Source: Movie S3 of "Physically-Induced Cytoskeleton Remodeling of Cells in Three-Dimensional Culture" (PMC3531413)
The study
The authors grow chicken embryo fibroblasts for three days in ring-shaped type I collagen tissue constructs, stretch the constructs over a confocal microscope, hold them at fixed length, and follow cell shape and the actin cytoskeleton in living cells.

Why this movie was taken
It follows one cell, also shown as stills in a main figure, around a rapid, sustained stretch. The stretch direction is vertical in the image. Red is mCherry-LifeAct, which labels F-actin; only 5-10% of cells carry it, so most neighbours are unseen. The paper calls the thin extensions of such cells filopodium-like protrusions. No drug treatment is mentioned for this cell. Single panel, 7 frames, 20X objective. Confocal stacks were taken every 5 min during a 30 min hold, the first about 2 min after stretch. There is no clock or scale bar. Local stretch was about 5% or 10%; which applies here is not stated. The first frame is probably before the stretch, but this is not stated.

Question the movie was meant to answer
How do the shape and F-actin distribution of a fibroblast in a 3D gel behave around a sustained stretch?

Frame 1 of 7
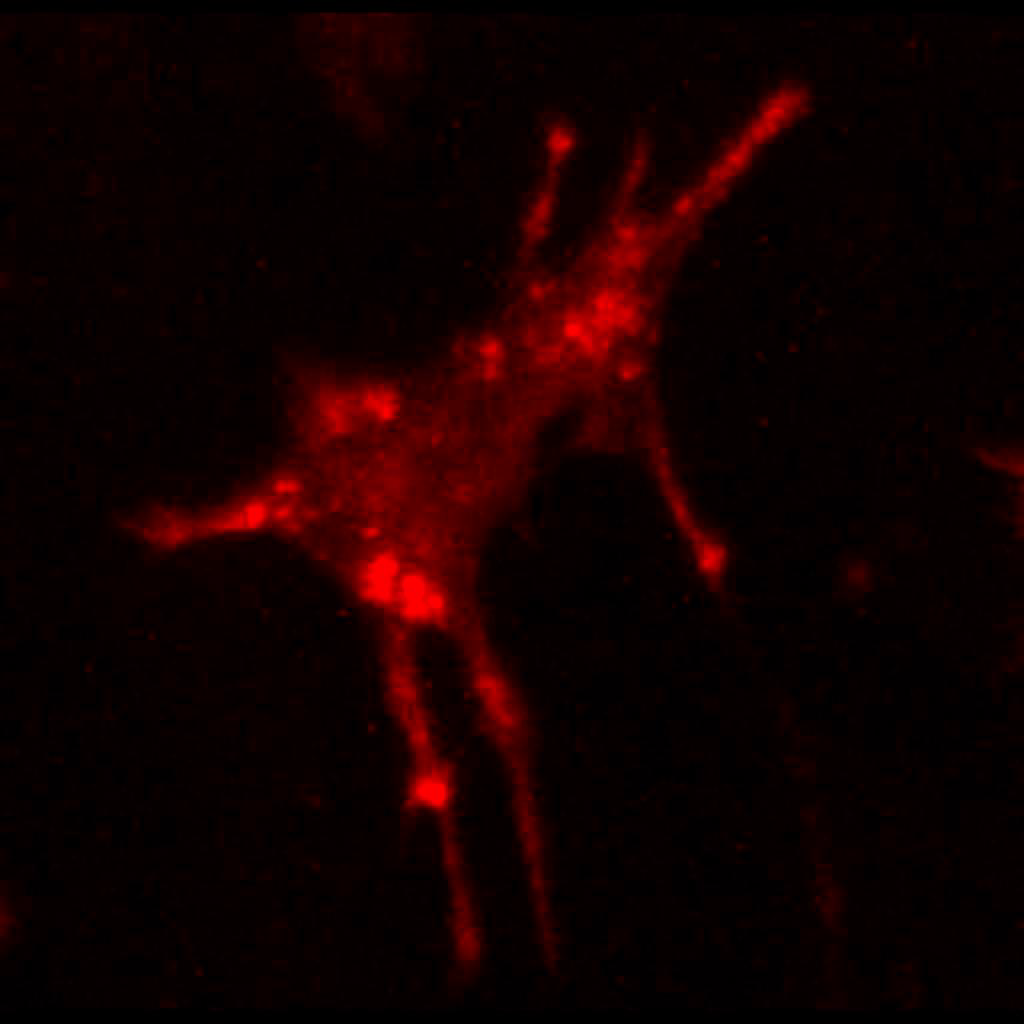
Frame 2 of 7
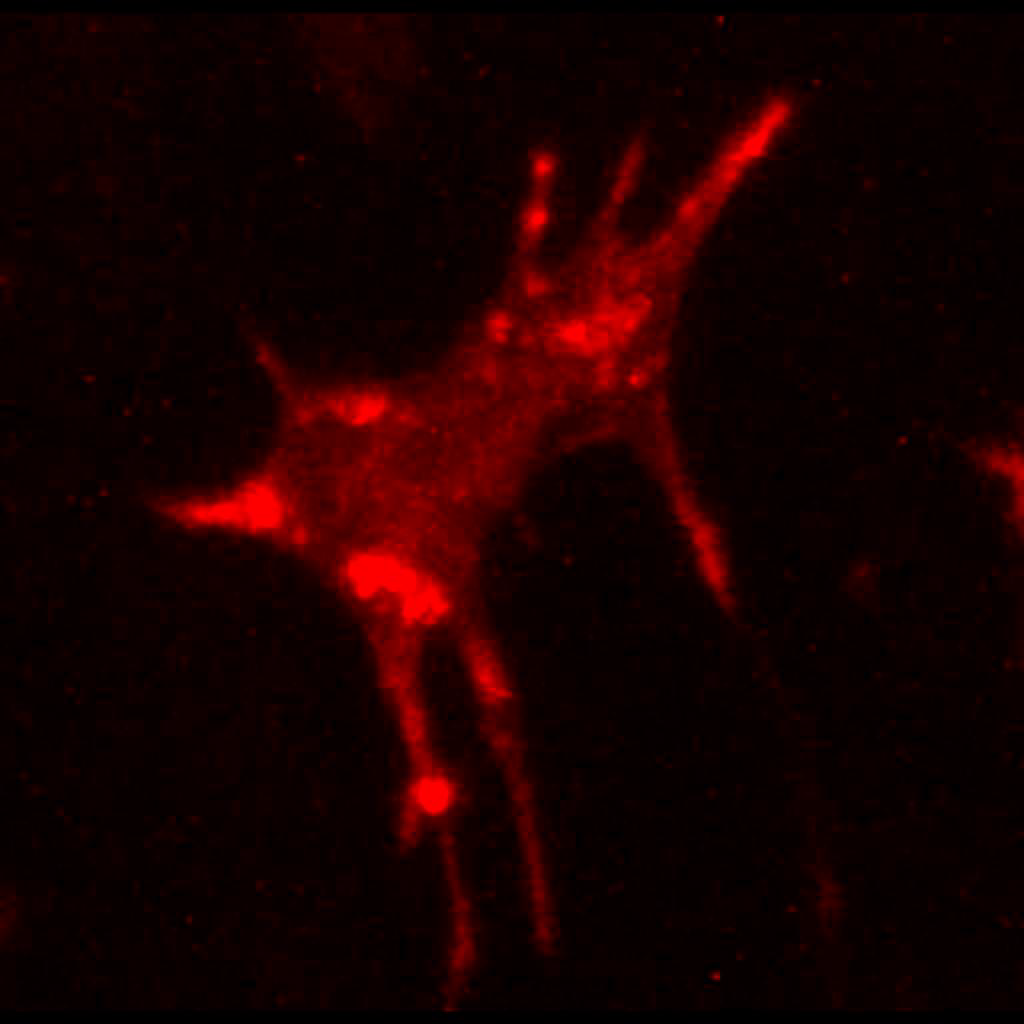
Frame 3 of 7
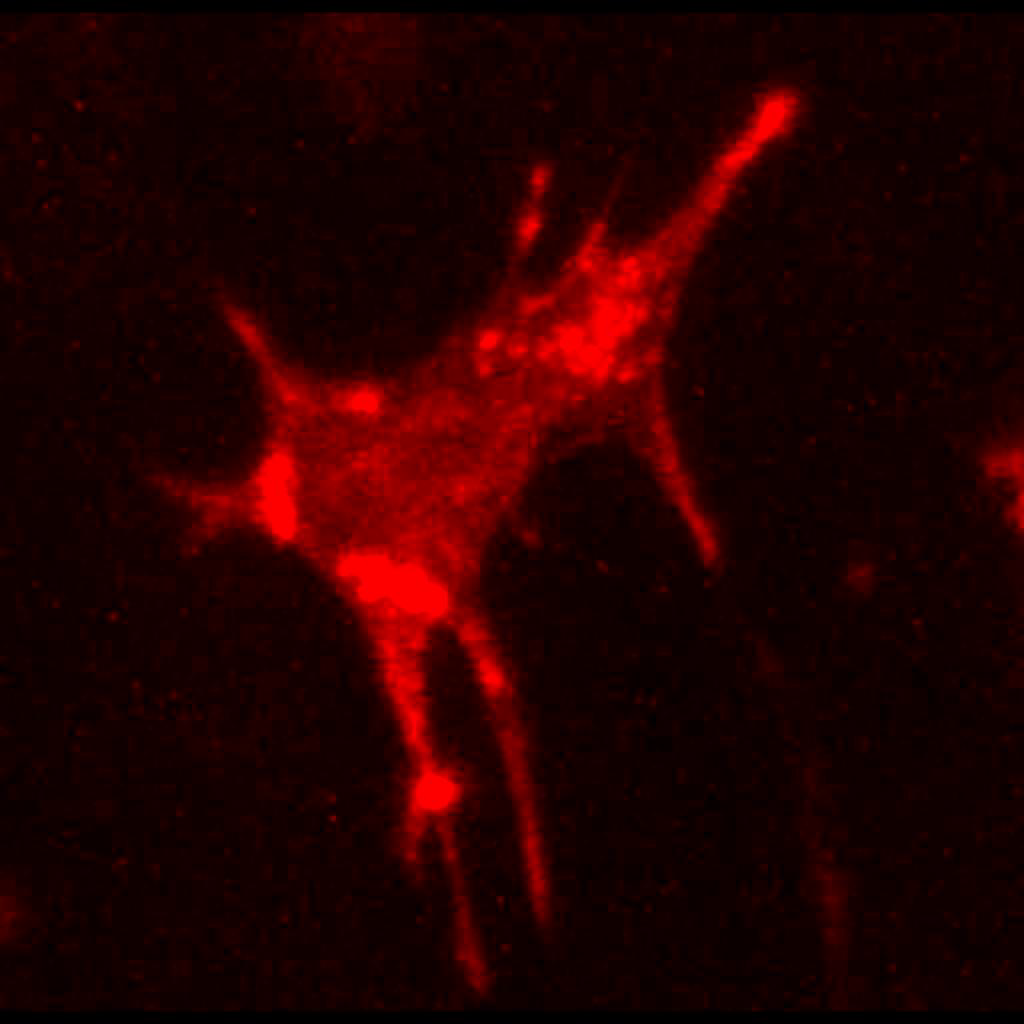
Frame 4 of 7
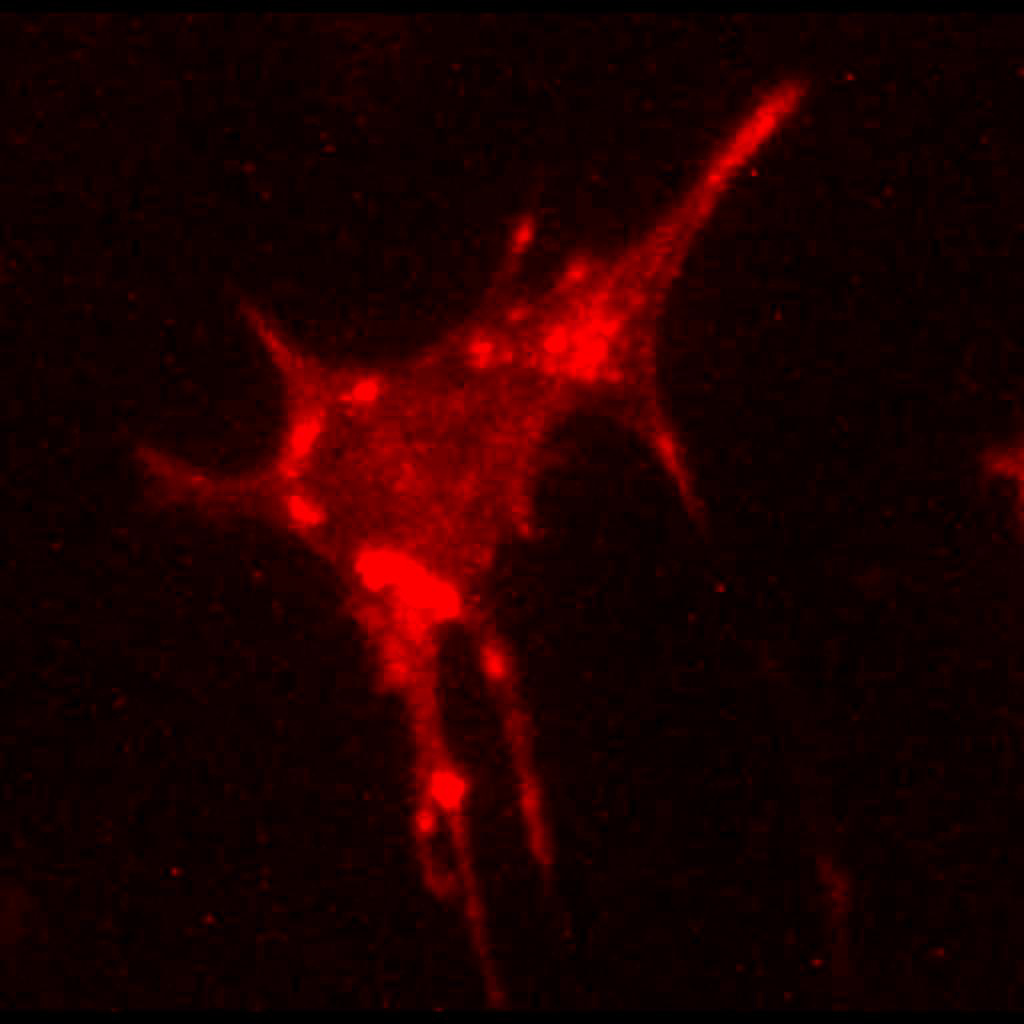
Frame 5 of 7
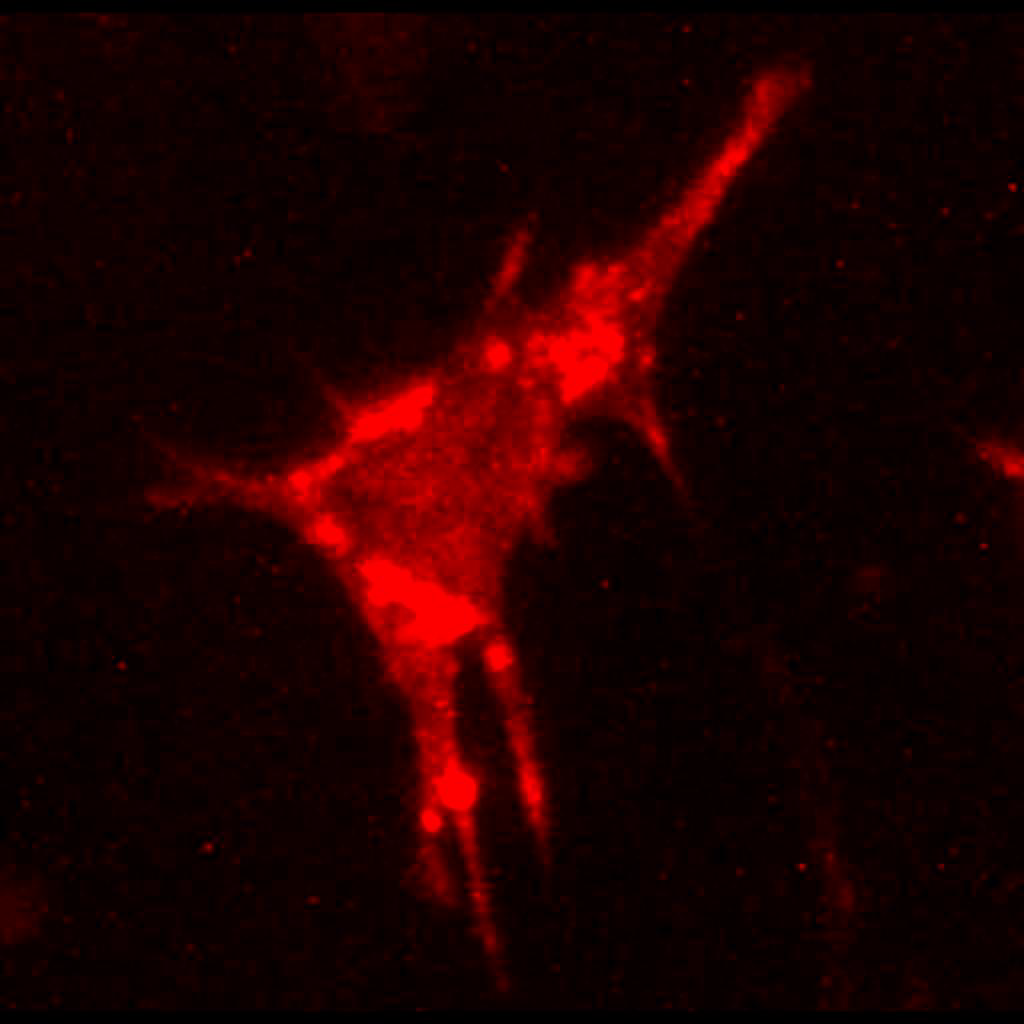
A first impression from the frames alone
The side protrusion seems to be replaced by a re-aimed strand rather than surviving. The notes treat this as one protrusion that outlived the loss of its actin. Across the frames, its visible tip swings progressively from the lower-extension side toward the territory of the lost corner spike, while its base stays near the same corner. In frames 3-6 it is frayed or forked, and in frame 7 one curved strand remains, on the spike side. The shift along the stretch axis is larger than any field drift suggested by background spots. One possibility is that the original strand was abandoned and a neighbouring branch took over its root. Another is that the protrusion stayed attached to a collagen fibril that rotated as the cell pulled. If it is a handover, protrusion 'survival' counted by root position would hide turnover of the actual attachments.

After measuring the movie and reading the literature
Side arm of stretched fibroblast forks and swings
In one stretched fibroblast, a sideways arm keeps its root while its visible tip swings by about 50 degrees and forks, but the movie cannot show whether one strand replaced another, and forking of this kind is also seen in an unstretched cell.

What cannot be tested comes first. Whether one strand replaced another needs full stacks, faster sampling, a membrane label and an image of the collagen. None is available, so the handover can be neither shown nor excluded.

What is seen concerns one arm of one cell. A fibroblast in collagen carries a sideways arm. Around a fixed root and after drift correction, its angle goes from about -27 to +22 degrees over seven frames. Shifting the root by 20 pixels keeps the result. Distant landmarks move much less along the stretch axis and the body turns the opposite way. The arm is clearly forked in frames 3, 5 and 6.

Some measurements go against a simple swing. At outer radii the angle dips in frame 5, when the lower branch is brighter, and the leftmost point jumps between branches. Frame 7 is mainly one strand, with a weak second tip peak. The first reading also needs correction on timing: more than half of the swing precedes loss of the corner spike, and that spike is at most a blur in frame 1. Figure 1A's 'before stretch' picture matches frame 2 by eye, so some swing may precede the test stretch.

The upper branch continues the original tip's path while the lower branch appears in frame 3. This makes abandonment of the original strand less likely than the first reader thought, without excluding it. A dragged fibril also remains possible, since no landmark lies near the tip. Turnover of attachments at the tip is an inference from its sideways motion.

Of five other movies opened, none shows an equal swing. One, Movie S2, an unstretched cell, clearly shows a forked arm whose side branches come and go; its main peak shifts by about 26 degrees at one radius and less further out. Thus forking does not need stretch, while the size of the swing has no matched control. Movie S6 looks similar by eye, but its measurement is mixed.

The paper describes protrusions that extend and retract continuously and scores three response classes. Figure 1A shows this arm without comment, and I found no fork or angle measurement. The nearest opened work reports filopodia sweeping about their base, including in collagen, and fibroblast protrusion turnover in 3D collagen.

Conclusion: the re-aiming and the fork are real in this single arm; their cause is open; ordinary tip splitting is the likeliest account, and little is new.

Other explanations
1. Root handover to a neighbouring branch, about 15%. For: fork, then mostly one strand on the spike side. Against: the upper branch is the step-by-step continuation of the first tip, the lower one is the newcomer in frame 3, and brightness alternates. Not excluded: 5-min gaps could hide a swap. 
2. One attachment on a collagen fibril that rotates or is dragged, about 20%. For: near-fixed base, steady shift of the upper branch. Against: two branches with different headings; distant landmarks hardly move in y. Not excluded: no fibril image, no landmark near the tip. 
3. Depth effect, different strands moving in and out of the stack, about 8%. For: 20X, brightness changes, the paper mentions z-motion. Against: methods describe stacks through the cell thickness. Not testable here. 
4. Field drift or rigid rotation, about 2%: against, checks. 
5. Immediate passive strain of 5-10%: cannot by itself give a change spread over all frames (inference).

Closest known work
Nearest opened: PMC8960877 (passages). LifeAct filopodia sweep, rotate and bend about their base, also in collagen I. Same: tip sweeping about a base. Differs: thin filopodia, seconds to minutes, no stretch. 
PMC2764386 (passages): fibroblasts in 3D collagen extend and retract protrusions on the spot and displace fibres. Same: fibroblast protrusion turnover in 3D collagen. Differs: no stretch, no fork or angle tracking. 
PMC5893312 (search listing only, not opened): dynamic, highly branched protrusions in 3D collagen, cancer cells. 
Left as new: one example of a forked transverse arm re-aiming by about 50 deg during a hold after stretch. A descriptive detail, n=1.

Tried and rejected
Drift from background landmarks: too small, but none near the tip. Rigid body rotation: opposite sense. Leftmost mask point: flips between branches, so a poor measure. Outer radii: swing not monotonic, dip in frame 5. S2 arc measure: only about half the swing, hand-placed roots; my first report overstated it as starting at -29. S6 arc measure: weighted angles contaminated by the body; peak angles at 65 px (3, 1, 4, -2 or -8, and 9, 21) suggest a late upward tilt, but at 110 px they stay near 10-17, so it is not counted as a repeat. Matching Fig 1A by pixels: impossible, done by eye; 'after' resembles frame 7 or a later stack.

